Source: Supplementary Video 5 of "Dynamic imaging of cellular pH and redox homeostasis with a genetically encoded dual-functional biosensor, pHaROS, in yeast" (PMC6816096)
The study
The authors build pHaROS, a fusion of iLOV (redox-sensitive) and mBeRFP (pH-sensitive), and use it to follow pH and redox potential together in living budding yeast.

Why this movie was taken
It is one of a set of single-cell recordings of the nucleus over the time of the cell cycle. Wild-type BY4741 yeast carry the nucleus-targeted probe NLS-pHaROS, with no drug treatment mentioned; the budding assay used spinning disc confocal microscopy at 30 °C. The single panel is a pseudocoloured ratio image, most likely pH (mBeRFP excited at 561 versus 488 nm; scale 5.0 to >7.4); if it is the Eh version, the scale is -310 to -250. The colour key is not in the frames. The yellow outline is not explained. One frame every 5 min, 0 to 300 min, clock printed. No scale bar in the frames.

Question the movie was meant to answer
How does the nuclear ratio signal behave over 5 h in this cell, and does the cell progress through budding?

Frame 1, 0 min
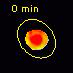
The system is a single budding yeast cell whose nucleus carries NLS-pHaROS, a probe concentrated there by nuclear import. This is very probably the pH version, in which the mBeRFP excitation ratio reports nuclear proton concentration. Yeast normally holds its cytosol near neutral by exporting protons through the plasma-membrane pump Pma1 and moving them into the vacuole with the V-ATPase. Nuclear pores pass small ions, so nuclear pH should largely follow cytosolic pH. Yeast mitosis is closed: the intact nucleus moves to the bud neck, stretches through it and splits, so the probe can also reveal division. The recording asks whether the ratio stays steady or shifts as the cell cycles.

At the start, the cell has one compact, rounded nucleus inside an ovoid outline that marks the cell edge. No bud is drawn, although the other recordings of this set outline even small buds, and the nucleus is not stretched. An unbudded, G1-like state fits, and the supplement describes the matching video as a cell that cannot enter S phase. The core, about a quarter of the nuclear area, reads at one limit of the scale, probably the end marked above pH 7.4; the rim reads lower along it. Protons diffuse too fast to sustain such a gradient easily, so weak, blurred edge signal mixed with background is likelier. A core at the limit cannot show further change in that direction.

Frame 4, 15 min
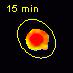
The cell holds its nuclear ratio nearly steady over these 15 min, as expected if Pma1 and the V-ATPase balance the acid made by metabolism (in the redox reading, if the glutathione and thioredoxin systems balance oxidation). The nuclear centre keeps the same reading in every frame. The zone sharing that reading is slightly broader by 10 to 15 min, too little to call a shift. If it sits at the end of the scale, small changes would be hidden. A strongly different patch on one side of the rim appears at 10 min and is gone at 15 min, which supports weak edge signal over a real proton or redox gradient.

The probe region gains a small corner at 10 min, still present at 15 min, pointing toward one end of the cell. It could be the nuclear envelope bulging or being pulled by microtubules, or dim surrounding signal crossing the display threshold. The nucleus remains single and unstretched, so anaphase has not begun.

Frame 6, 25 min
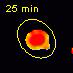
The cell keeps its nuclear ratio regulated: the centre gives the same reading at 20 and 25 min. The band near that reading now covers more of the nucleus, reaching the rim on one side, while the opposite rim still differs. This could be a slight drift in nuclear pH (or redox), easier to see away from a centre that may be at the end of the scale. The uneven rim and frame-to-frame changes make weak edge signal an equally good explanation.

The corner of the probe region has now lasted from 10 to 25 min, always facing the same end of the cell, so random noise at the threshold is less likely. A nuclear envelope bulge, or microtubules pulling on a spindle pole body, is possible, but steady dim signal nearby would also fit. The nucleus is still single, with no anaphase stretching. Signal appearing well outside the outline at 25 min is probably a neighbouring cell's nucleus, not a daughter nucleus.

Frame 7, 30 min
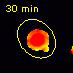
The cell's nucleus continues a slow one-way change in its ratio: the zone sharing the central reading now covers about 39% of the nucleus, against 25% at 0 min and 35% at 25 min. The centre itself stays put, but at the limit of the scale it could not show a further shift. The nucleus moves closer to the central reading on the side away from the corner, well inside the rim, while the corner side departs slightly further. A real pH shift should spread through the whole nucleus almost at once, so the opposed sides still point to mixed edge signal on the corner side; the inward spread on the other side keeps a slow drift open.

The corner now projects a little further, as a small blunt tab toward the same end of the cell, while the main body looks slightly rounder. A local flare of the nuclear envelope, or cytoplasmic microtubules pulling on a spindle pole body, could produce this, but so could dim probe signal beside the nucleus. The tab stays well inside the outline and the nucleus is single, so this is not anaphase stretching. If it is the start of nuclear movement into a bud, it should lengthen and cross the outline.

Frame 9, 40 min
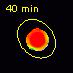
The nucleus returns to a simple rounded shape without dividing. The tab is gone by 35 min and still absent at 40 min, so it did not lengthen or cross the outline, which counts against my suggestion that it began nuclear movement into a bud. A nuclear envelope flare that relaxed, or a brief microtubule pull that was released, could fit. So could a dim patch that dropped below threshold or left focus. Small corners now appear elsewhere, on one flank at 35 min and at another point at 40 min, which suggests minor envelope fluctuation or threshold noise.

The cell's nuclear ratio keeps creeping the same way: the zone sharing the central reading reaches about 44% of the nucleus. The steady centre does not prove steady proton balance, because it already sits at the limit of the scale. A strongly different rim patch at 40 min, away from the former tab, again looks like weak edge signal. The signal outside the outline has vanished by 40 min, probably because the neighbouring nucleus moved out of view or focus. Interphase remains plausible; no bud is outlined.

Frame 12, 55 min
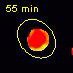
The cell keeps its nucleus single and compact and still shows no sign of anaphase. The nucleus is nearly round at 45 min, slightly angular at 50 min with a blunt corner on one flank, and more compact again at 55 min, so no directed stretching builds up. One flank looks flattened at 40, 50 and 55 min, facing the roomier end of the cell. A vacuole pressing on the flexible nuclear envelope could do this, but none is visible here.

The nuclear ratio continues to move: the zone at the central reading grows from about 44% of the nucleus at 40 min to 57% by 45 min, then holds at 55 min. The centre is at the limit of the scale, so only the surrounding zone can show a shift. A slow pH change would do this, and so would stronger probe signal near the edge. One side of the rim still differs through 55 min, which fits a slight offset between the two excitation images, from nuclear motion or optics.

Signal reappears well outside the outline at 55 min, probably a neighbouring nucleus, with a reading similar to this one's centre.

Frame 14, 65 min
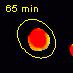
The cell's nucleus changes shape without dividing. It becomes wedge-like at 60 min, with its flat flank facing the roomier end of the cell again, then rounds into a smooth oval by 65 min. The nuclear envelope is flexible, so a vacuole pressing on it or a brief microtubule pull could do this; neither is visible, and rotation or a change of focus would also fit. The nucleus stays well inside the outline, with no sustained stretching that would suggest anaphase.

The nuclear centre still shows no resolvable change in pH (or redox), while much the same side of the rim differs throughout. The probable neighbouring nucleus, now further into view, shares the central reading but has its differing edge on another side. That weakens my suggestion of an offset between excitation images if the offset is the same across the field. Separate nuclear motion between exposures, or weak out-of-focus edge signal, now seems more likely.

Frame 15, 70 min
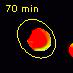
The cell's nucleus flattens again on the flank facing the roomier end of the cell, going from the smooth oval at 65 min to a wedge with a pointed corner at one end of that flank. This flat side has now come back in the same place several times, which favours a lasting neighbour there, probably a vacuole pressing on the flexible nuclear envelope, over random threshold noise. The vacuole is unlabelled, so this remains a guess. The nucleus stays single and inside the outline, with no anaphase stretching.

The zone at the central reading holds at about 60% of the nucleus, so this interval shows no clear pH shift. The rim opposite the flat flank now departs further from the central reading. The unchanged centre cannot tell an edge effect from a real shift, because it is at the limit of the scale, but a change confined to one side is hard to explain with fast-diffusing protons. A small nuclear movement between the two exposures would fit, and could also sharpen the apparent flattening, so the shape and rim changes may not be independent.

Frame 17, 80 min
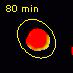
The cell's nucleus relaxes from its wedge shape back toward a rounded one. The flattened flank largely fills out by 75 min and the pointed corner softens, leaving only a slight flat side by 80 min. If a vacuole does press there, the contact must come and go or the nucleus must turn against it, since the shape recovers within 5 to 10 min. By 80 min the nucleus also sits slightly closer to the roomier end of the cell, while the probable neighbouring nucleus shifts the opposite way, so simple stage drift does not explain both. The move is small and it stays single, compact and inside the outline, with no anaphase stretching.

The nuclear centre shows no resolvable change in pH (or redox). A narrow rim patch departs most strongly at 75 min, just as the flank rounds out, then fades by 80 min. That weakens my suggestion that one movement between exposures caused both the flattening and the rim difference; weak edge signal remains likely.

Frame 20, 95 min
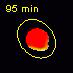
The cell is still in a non-dividing state: its nucleus stays single, compact and inside the outline. It rounds up at 85 and 90 min, then shows a blunt corner and a straighter adjoining flank at 95 min, on the side away from the roomier end of the cell. The flank facing the roomier end, flattened several times before, is now rounded, so a vacuole pressing steadily there looks less likely; nuclear rotation or brief envelope deformation fits better.

Wild-type yeast in rich medium at 30 °C divide about every 90 min, and anaphase stretching usually lasts long enough to catch at 5 min intervals. With none seen by 95 min and still no bud outlined, this cell may be cycling slowly or held in G1.

The zone at the central reading now covers about 77% of the nucleus, against 71% at 80 min, so the slow outward spread continues. The differing rim broadens at 85 min and retreats by 90 min. The centre, at the limit of the scale, cannot show whether this wobble is pH, but its confinement to one side favours an edge effect. The probable neighbouring nucleus is out of view by 95 min.

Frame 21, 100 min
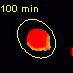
The cell's nucleus draws the blunt corner seen at 95 min into a small pointed tip by 100 min, on the side away from the roomier end, while the rest of it stays round. The main body also shifts slightly toward the tip's side, by about a twentieth of its width. Microtubules pulling on a spindle pole body would fit a tip and body moving the same way; a local flare of the nuclear envelope is also possible. The shift is no larger than earlier wobble, and earlier corners came and went within minutes, so it is not evidence of nuclear entry into a bud. The tip stays inside the outline and the nucleus is single, so I see no anaphase.

The differing rim now widens along the flank beside the tip, and differs most near the tip itself; the centre, at the limit of the scale, shows no change. A thin projection would hold little probe, so weak signal mixed with background is likelier than a local proton difference. The probable neighbouring nucleus returns to view with a reading like this nucleus's centre.

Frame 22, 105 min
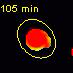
The cell's nucleus turns the pointed tip of 100 min into a broader, blunt lobe, still on the side away from the roomier end, with a shallow indentation where it joins the main body. The lobe now carries the central ratio almost to its end, so it probably contains probe-filled nucleoplasm. The redox recording of what is probably the same cell also shows a nucleus pointed to this side at 105 min, which supports a real change of shape. That weakens my view that weak signal mixed with background explained the tip.

A bulge of the nuclear envelope, or microtubules pulling on a spindle pole body, would fit, and so would a vacuole denting the envelope beside the lobe; none of these structures is labelled. The projection has now developed over three frames, from 95 to 105 min, and the nucleus is slightly longer along that direction. It remains single and inside the outline, so this is not clear anaphase.

Two rim patches, on the main body and on the lobe's flank, depart further from the central reading. The centre is at the limit of the scale and cannot test this, but local patches fit an edge effect better than a shift of the whole nucleus.

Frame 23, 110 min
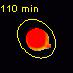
The cell's nucleus draws most of the broad lobe of 105 min back into its main body, leaving a narrow, short tab at nearly the same place by 110 min, while the rest rounds up. A projection has now stayed on this side for four frames, from 95 to 110 min, so a lasting local cause is likelier than threshold noise. A nuclear envelope flare or intermittent microtubule pull on a spindle pole body would fit; dim probe signal beside the nucleus remains possible. Anaphase should lengthen the nucleus and carry it through the bud neck. Instead the lobe shrinks and the tab stays inside the outline, so the slight lengthening at 105 min was not the start of division.

The central ratio shows no resolvable change in pH (or redox). The tab's core reads closer to the centre than the band at its base does, a patchy pattern that weak signal explains better than a proton or redox gradient. The probable neighbouring nucleus is out of view again.

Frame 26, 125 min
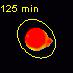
The cell's nucleus pushes out again on the side away from the roomier end. The narrow tab broadens into a blunt shoulder by 115 min, persists as a corner at 120 min, then becomes a pointed beak at 125 min that almost reaches the outline. Projections have now recurred on this side since 95 min, as the tab did from 10 to 30 min, shifting slightly along the flank, so a persistent local cause looks likelier. Cytoplasmic microtubules pulling a spindle pole body toward the cortex would fit, and in budding yeast such pulling helps bring the nucleus to the bud neck before anaphase. An envelope flare is equally possible. The main body stays round and barely moves, so neither nuclear migration nor anaphase is established. The outline is unchanged throughout, whereas the set's recordings of budding cells redraw it and add the growing bud, so this cell has probably not budded.

The zone at the central reading holds at about two-thirds of the nucleus, so I see no clear pH shift here, and the beak's core reads close to the centre. A strongly different rim patch at 115 min, in the dent beside the shoulder, is gone by 120 min, when another appears briefly on the opposite flank; such flicker again suggests weak edge signal.

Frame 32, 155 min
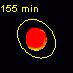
The cell keeps its nuclear projection for most of this interval, then loses it within one frame. From 125 to 150 min the beak stays on the side away from the roomier end, almost reaching the outline, and alternates between pointed and blunt. By 155 min it is gone and the nucleus is smooth and round. Having lasted since about 95 min, the projection is unlikely to be threshold noise. Cytoplasmic microtubules holding a spindle pole body near the cortex and then letting go would fit, as would a nuclear envelope flare relaxing.

The main body, which had looked up to a fifth larger in area than at 0 min around 120 to 130 min, is back near its starting size, so part of the nucleus may instead have left the focal plane. No stretched or second nucleus is visible and no bud is outlined, so division is not shown.

The zone at the central reading widens again, from about 66% of the nucleus at 125 min to 76% at 155 min, so the slow one-way change continues. The strongest departures switch between the beak's two flanks, which suggests weak edge signal; the centre, at the limit of the scale, cannot confirm it.

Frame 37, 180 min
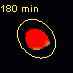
The cell's nucleus builds a new projection after rounding up at 155 min, and it again faces the end of the cell that the earlier projections faced. A slight corner appears from 160 min, lies further along the flank at 170 min, and gives way to a narrow tab at 175 min nearer the earlier beak's direction. By 180 min the tab is a broad, tapering beak still short of the outline. The return to one side after a complete rounding argues for a lasting feature there, such as the nucleolar envelope with its flare, or a spindle pole body whose microtubules keep reaching the same stretch of cortex. The shifts along the flank show that it is not fixed to one point. The nucleus stays single and its main body hardly moves, so neither migration to a bud nor anaphase is shown.

The zone at the central reading grows from about 76% to 86% of the nucleus, so the slow outward spread continues while the centre stays at the limit of the scale. The tip departs strongly while thin at 175 min, then nears the central reading as the beak broadens, as expected if probe-filled nucleoplasm enters and dilutes weak edge signal.

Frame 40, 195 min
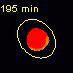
The cell's nucleus keeps its projection toward the same end as before until 190 min, then loses it within one frame and is rounded by 195 min. Along the way the beak broadens into a blunt shoulder at 185 min and becomes a sharp corner with a straight adjoining flank at 190 min. This repeats the quick rounding at 155 min. Microtubules releasing a spindle pole body, or a nuclear envelope flare relaxing, would fit both episodes, but so would the projection leaving focus. The projection never reached the outline, and the nucleus stays single, so it again did not lead to visible anaphase. More than two typical division times have now passed without it, and no bud has been outlined, so a block or long pause before budding looks likelier than a missed division; light stress is one possible cause.

The differing rim forms a broad crescent on the former beak's side by 195 min, and the zone at the central reading dips from about 86% to 79%. The centre, at the limit of the scale, cannot show whether pH moved slightly, but the one-sided crescent favours weak edge signal or nuclear motion between exposures over a proton gradient.

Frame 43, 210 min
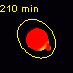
The cell's nucleus pushes out a new projection toward the same end as the earlier ones, within 5 min of rounding up. At 200 min it is a small knob on a narrow neck, almost reaching the outline. It becomes a short tab further along the flank at 205 min, then a broader beak further on by 210 min. This shift along the flank over three frames, about 20 degrees in all, suits nuclear rotation or microtubules sweeping a spindle pole body, and argues against entry into a bud neck, which stays fixed in the cortex. A simple pull should draw out a taper, so the knob looks more like an envelope bleb. Starved yeast can pinch nuclear blebs into the vacuole, but this one broadens back into the nucleus rather than detaching. No anaphase is visible.

The zone at the central reading again covers nearly 90% of the nucleus, and the projection's core reads close to it. The centre is at the limit of the scale, so it cannot rule out a small pH change. The rim in the dent beside the beak departs further at 210 min, again probably weak edge signal.

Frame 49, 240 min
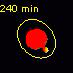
The cell's nucleus now maintains one narrow projection toward the same end instead of repeatedly losing and rebuilding it. The beak of 210 min narrows to a stalk by 215 min and persists in every frame to 240 min, when it is a small knob on a thin neck. It swings one way along the flank until 215 min, back by 220 to 225 min, then the first way again to 240 min, so the earlier sweep was part of a wobble within an arc of roughly 30 degrees. A lasting nuclear envelope flare, or a spindle pole body held by cytoplasmic microtubules, would fit. In other work, mitotically delayed yeast form a flare next to the nucleolus (PMC10298490); neither a mitotic delay nor the nucleolus is shown here. The stalk does not lengthen steadily or cross the outline, and the main body stays in place, so anaphase is not visible.

The central reading fills about 90% of the nucleus and sits at the limit of the scale, so little further change could be seen. The knob departs strongly at 240 min but matched the centre at 225 min; because it still appears joined to the nucleus, weak signal remains likelier than a separate proton compartment.

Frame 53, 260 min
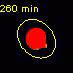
The cell's nucleus draws its knob back in rather than pinching it off or passing it into a bud. The thin-necked knob of 240 min is a short tapered stalk at 245 min and only a blunt corner by 250 min. It then pokes out slightly as a small tab at 255 min and becomes a broad-based corner with a straight adjoining flank by 260 min. All of this happens at nearly the same place, so the site outlasts the retraction. That suits a lasting envelope flare, or a spindle pole body pulled with varying force by cytoplasmic microtubules, although tilt out of focus could also shorten the stalk. The nucleus stays single and its main body barely moves, so anaphase is still not visible.

The central ratio shows no resolvable change in pH (or redox). The differing reading moves from the knob's tip to the stalk's base at 245 min, then shrinks to the corner's edge as the base broadens, which supports weak signal over a separate proton or redox compartment.

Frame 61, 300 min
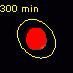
The cell's nucleus pushes its projection back out at the same site, and this time the tip appears separated before it is lost. The 260 min corner becomes a knob on a thin neck at 265 min, a sharp beak at 275 min, a tapered stalk at 280 min, a short tab at 285 min and a thin stalk again at 290 min. At 295 min a small spot, about 3% of the nuclear area, lies apart from a rounded nucleus just where the stalk's tip had been, and by 300 min it is gone. This reopens pinching-off, which I set aside at 260 min, but a neck too thin to detect, followed by loss of focus, fits the unchanged position at least as well. In piecemeal autophagy of the nucleus, yeast bud small nuclear blebs into the vacuole; in starved cells of this strain a nucleoplasmic reporter entered the vacuole only late, after prolonged nitrogen starvation (PMC3386919). The spot is far too small for a daughter nucleus, and the main body barely shrinks.

The spot's core reads close to the nuclear centre, so it shows no acidic vacuolar exposure. The central reading now fills about 97% of the nucleus at the limit of the scale, up from 25% at the start. No anaphase is visible, and no bud has been outlined in 5 h, so the cell has probably not budded.

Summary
This yeast cell imports NLS-pHaROS into its nucleus, where the probe very probably reports pH. Nuclear pores pass protons, so nuclear pH should follow the cytosol, normally regulated by Pma1 and the V-ATPase.

The nuclear centre sits at the limit of the display scale from the first frame, so its steadiness does not show steady pH. The zone sharing that reading spread slowly outward: about 25% of the nuclear area at 0 min, 56% at 55 min, 69% at 100 min, 86% at 180 min and 97% at 300 min.

The nucleus stayed single. Its main body looked up to a fifth larger in area around 120 to 130 min, then returned to its starting size. It extended short projections at 10 to 30, 95 to 150, 160 to 190 and 200 to 290 min, always toward the same end of the cell, rounding up between episodes. A small separated spot appeared at 295 min and was gone by 300 min. No anaphase was seen.

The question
The nuclear ratio moves in one direction with no visible cycle-linked oscillation. The saturated reading is probably the end marked above pH 7.4, so a real change would be a rise. Growth of the probe signal at the edge, or unequal bleaching, could also spread it. The redox recording of what is probably the same cell shows no matching one-way spread. In the set's dividing cell the nuclear pH reading stays mixed and off this limit, while the cell that cannot enter M phase reaches it within about 15 min, so the reading may accompany a stalled cycle. Raw channels are needed to tell.

The cell does not visibly progress through budding. No nucleus stretches or enters a bud, and the outline never gains one, although other recordings of the set outline buds from a small size. This fits the supplement's description of the matching video as a cell that cannot enter S phase; the movie shows no DNA replication marker, so the stage of the block is the authors' reading.

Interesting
1. The nucleus repeatedly projects toward the same side. This could be a spindle pole body pulled by cytoplasmic microtubules, or a nuclear envelope flare beside the nucleolus, known from mitotic delay (PMC10298490). The M-phase-blocked cell of the set also forms a tab, at about 95 to 135 min. I am fairly confident that the shape change is real, but not of its cause. Label Spc42, Nop1 and tubulin, take z-stacks, and add nocodazole: microtubule-driven projections should disappear.

2. A small probe-containing spot lies apart from the nucleus at 295 min, where the projection's tip had been 5 min before. It could be a projection with an undetected neck, or piecemeal autophagy of the nucleus, although a nucleoplasmic reporter reached the vacuole only after prolonged nitrogen starvation in this strain (PMC3386919). Confidence is low, from one frame. Label Nvj1 and the vacuole membrane, and compare *atg1Δ* and *nvj1Δ* cells.

3. The nucleus shows no division or lasting enlargement over about three typical cycle times. The cell may be arrested, quiescent or light-stressed; excitation light slows yeast growth according to cumulative dose (PMC7718758). Confidence is fairly high that no division occurred, and low on the reason. Record brightfield with Whi5 and Myo1 markers, vary light dose, and compare unilluminated neighbours.

